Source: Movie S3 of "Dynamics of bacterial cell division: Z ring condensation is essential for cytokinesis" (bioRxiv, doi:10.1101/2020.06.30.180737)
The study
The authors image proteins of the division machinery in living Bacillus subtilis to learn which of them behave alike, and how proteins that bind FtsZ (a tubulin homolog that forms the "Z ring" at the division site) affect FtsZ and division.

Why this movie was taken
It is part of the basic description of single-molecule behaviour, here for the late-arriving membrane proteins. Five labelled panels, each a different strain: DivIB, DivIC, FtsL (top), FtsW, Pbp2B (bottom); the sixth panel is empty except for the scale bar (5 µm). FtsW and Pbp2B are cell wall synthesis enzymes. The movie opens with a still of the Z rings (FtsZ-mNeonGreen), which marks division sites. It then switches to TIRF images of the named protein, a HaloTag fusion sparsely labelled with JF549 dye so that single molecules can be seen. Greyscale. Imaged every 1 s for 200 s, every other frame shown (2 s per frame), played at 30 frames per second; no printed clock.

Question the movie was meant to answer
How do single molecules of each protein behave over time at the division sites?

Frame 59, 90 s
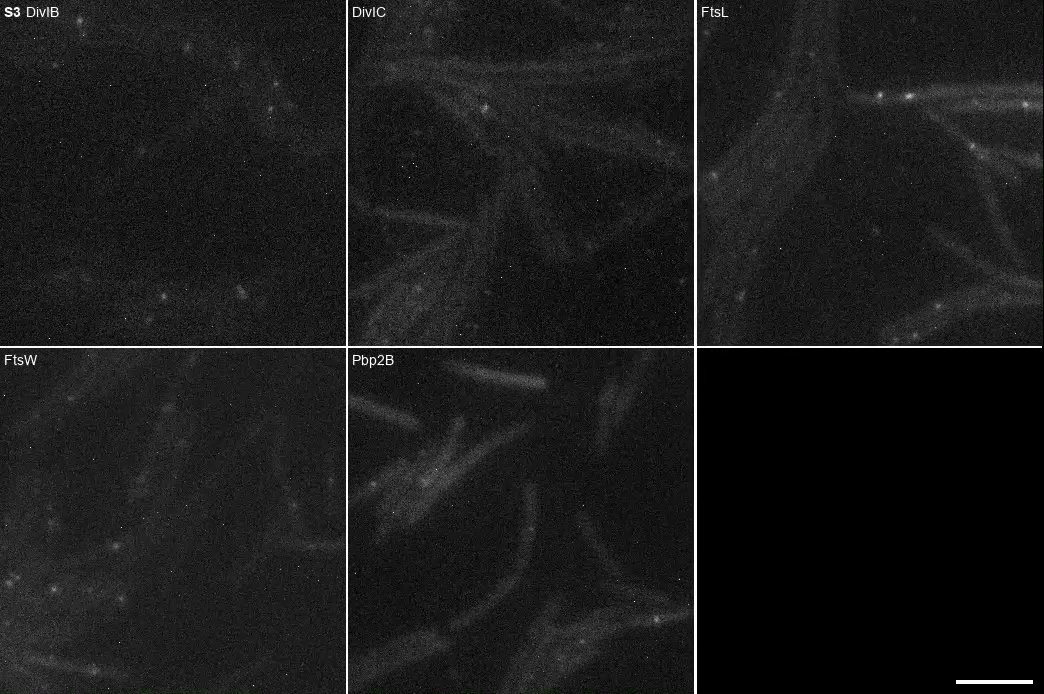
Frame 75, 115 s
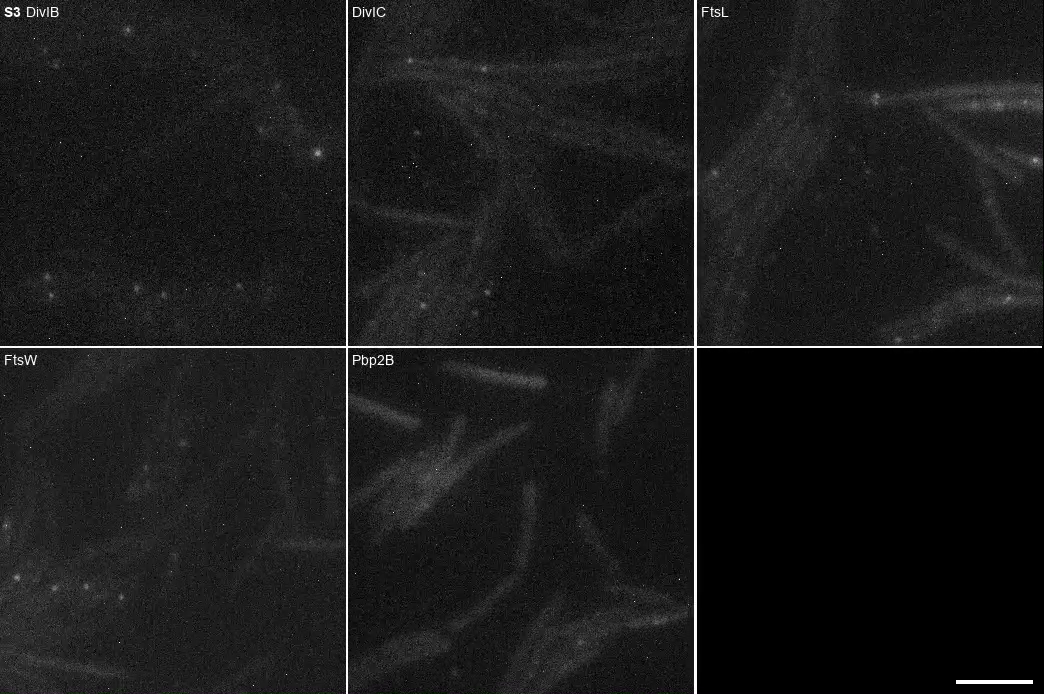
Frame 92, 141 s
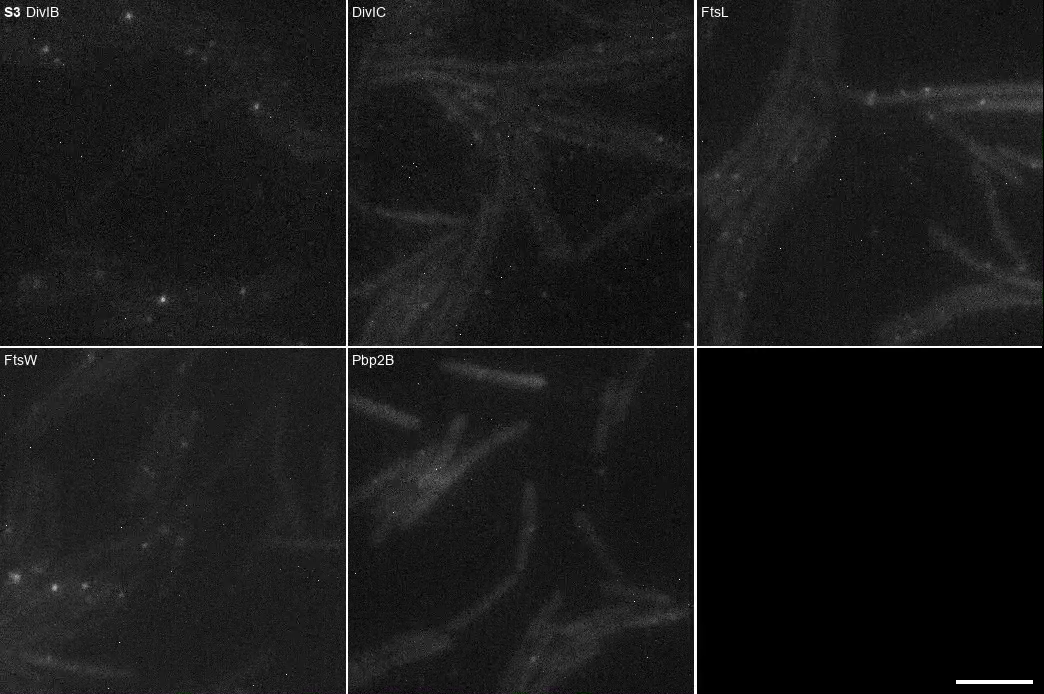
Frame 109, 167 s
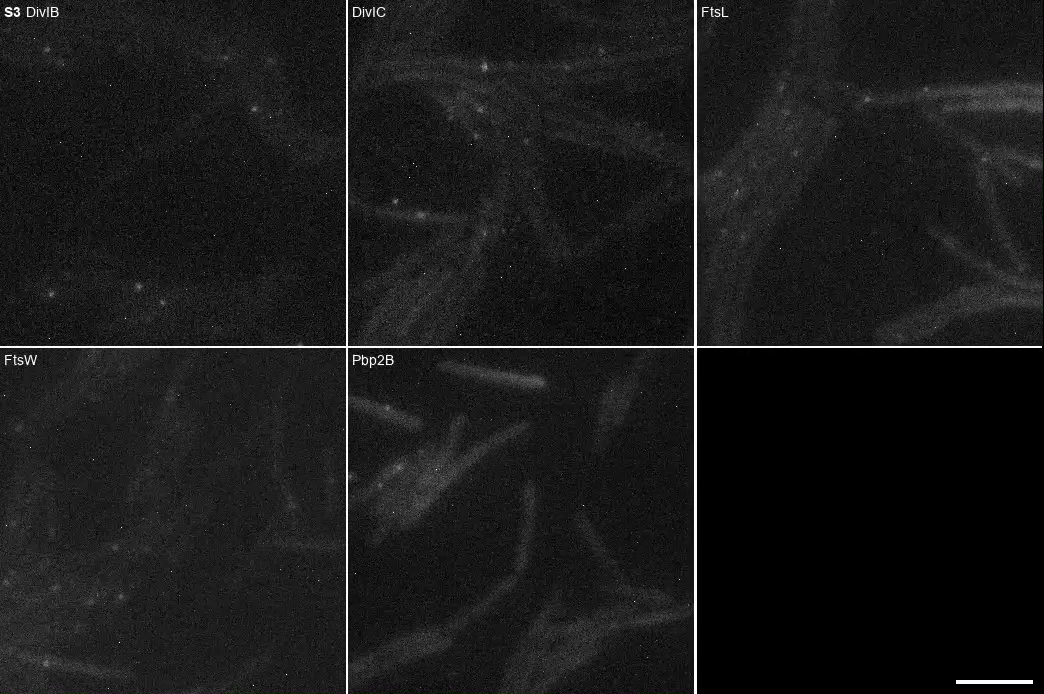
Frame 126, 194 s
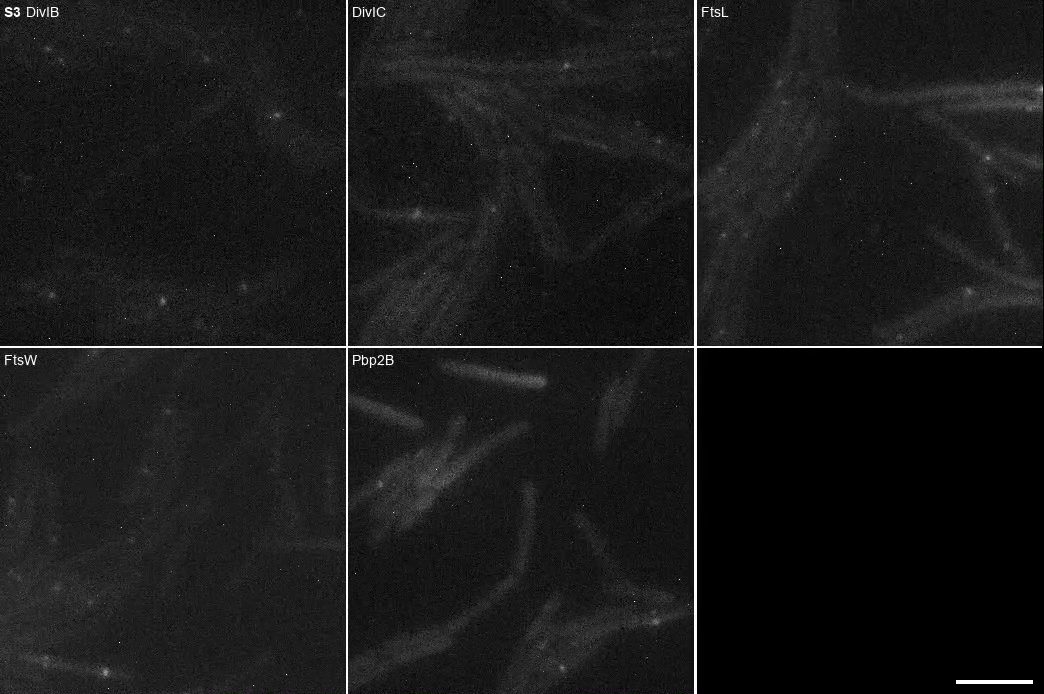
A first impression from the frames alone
Late proteins reverse direction on the same ring and retrace their path. One DivIC runs, turns and goes back about 0.45 µm at a similar speed. DivIB, FtsL and FtsW molecules also turn at the same site. A synthase adding to a single glycan strand should move one way, so a reversal needs explaining. The complex may contain two opposed synthases, the molecule may swap to another complex, or it may start a new strand in the opposite direction. A molecule rounding the cell edge could look like a turn in projection, but a turn seen inside the lit strip argues against that.

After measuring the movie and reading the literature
Some division proteins turn around and go back
A few labelled division-protein molecules moving round a bacterial division site appear to turn and go back along their path; the paper's own figure plots such turns without comment, and later papers measured and discussed them.

What spoke against the finding comes first. My automatic reversal score flags 10 of 111 mobile on-ring tracks in this movie, but also 2 of 14 in Movie S2, where the proteins should not travel. By itself that score does not show that late proteins reverse. One-way runs do separate the movies: 33 of 111 against 0 of 14. Matched random walks pass 0-6% of the time.

To narrow the claim I asked, after seeing the data, for a turn inside the FtsZ band, along its axis, with the spot brighter at the turn than on both legs. Four of 10 remain, one each of DivIB, DivIC, FtsL and Pbp2B, and 0 of 2 in the control. The FtsL track has a short gap. Being brightest at the turn is the opposite of a molecule slipping round the cell edge out of the illuminated layer, so these four are probably real turns, though two molecules crossing cannot be ruled out with one colour.

The DivIC molecule the first reader named goes 547 nm out and 572 nm back at 11 nm/s both ways, and 0 of 300 matched walks imitate it. Yet it dims by half at the turn, near the ring's edge. Handover or edge-rounding remain possible. The reader's argument that it turns inside the lit strip does not hold for this molecule. One named DivIB passes, the other lies 216 nm off the ring axis, the named FtsL is seen on one kymograph only, and the FtsW is not confirmed.

The source paper plots such turns without discussing them in the passages I read: a zigzag DivIC and a turning Pbp2B in Fig. 1C, more Pbp2B in Fig. 4D. Fig. S9 adds none. The Fig. 1C DivIC trace, mirrored, best matches the reader's own ring out of 57.

Stronger evidence is in print. In vertically held B. subtilis, 29% of processive PBP2B runs ended in a change of direction, and opposed synthases in a multimeric complex were suggested (PMC10994842). In S. aureus, FtsW, PBP1 and DivIB switch direction, with a new strand the other way suggested (PMC10994846). The B. subtilis elongation machinery reverses by tug-of-war (PMC11208587).

Seen: a few out-and-back tracks. Inferred: that they are single reversing molecules. Untested: why. At most, DivIB and FtsL turning in B. subtilis is new, and that rests on one stricter track each.

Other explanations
1. Random wandering or tracking noise. For: 2 of 14 control tracks flagged; matched walks pass 0-6%. Against: 0 of 300 for the named DivIC and DivIB 241,289; one-way runs 33 of 111 against 0 of 14. About 15% for the four stricter tracks.
2. Rounding the cell edge in projection. For: the named DivIC dims by half at the ring edge, and circle and V fits are about equal for most tracks (named DivIC rms 30 against 35 nm). Against: its legs are equally bright (626/573), though a return on the far side should be dim (inference; illumination depth not measured); the four stricter tracks are brightest at the turn. About 25% for the named DivIC, 5% for the four.
3. Two molecules crossing or handing over. For: the named DivIC nearly vanishes at the turn; DivIC 136,67 is twice as bright at the turn (1020 against 481 and 797), which a second molecule could also give; DivIB 241,289 follows a two-molecule episode. Against: gap-free detection in DivIB 51,295 and Pbp2B 249,266. Not testable with one colour. About 30% for the named DivIC, 15% for others.
4. Stage drift. Not measured directly; tracks turn at different times on different rings, which argues against it.

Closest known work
Nearest: PMC10994842 (opened): B. subtilis HaloTag-PBP2B, vertical cells; processive runs often ended with a change in direction (29 ± 3%); suggests opposing synthesis proteins in a multimeric complex. Same species and complex, face-on, so no projection problem. Differs: PBP2B only in the passages read.
PMC10994846 (opened): S. aureus FtsW, PBP1 and DivIB; a fraction switch between clockwise and counter-clockwise; suggests a new strand in the opposite direction. Different species.
PMC11208587 (opened): B. subtilis elongasome reversals, tug-of-war tuned by RodA level. Different machine.
PMC6386697 (opened by search terms): S. pneumoniae; terms found no reversal passage.
Left as new: at most DivIC, FtsL and DivIB turning in B. subtilis, with DivIC already plotted in the source.

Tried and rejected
First tracker: hot pixels counted as tracks, loose calls. Path shape, V against projected circle: not decisive. The reversal score as a detector: fails against its control, 10 of 111 against 2 of 14. My earlier statement that two Pbp2B tracks turn inside the ring: withdrawn for 232,293, which runs 325 nm off the ring axis. My earlier '6-7 convincing by eye': replaced by 4 of 10. Comparing a frequency with the published 29%: rejected, definitions differ. Turn brightness against far brightness: some samples had 3-6 points, so replaced by leg medians.

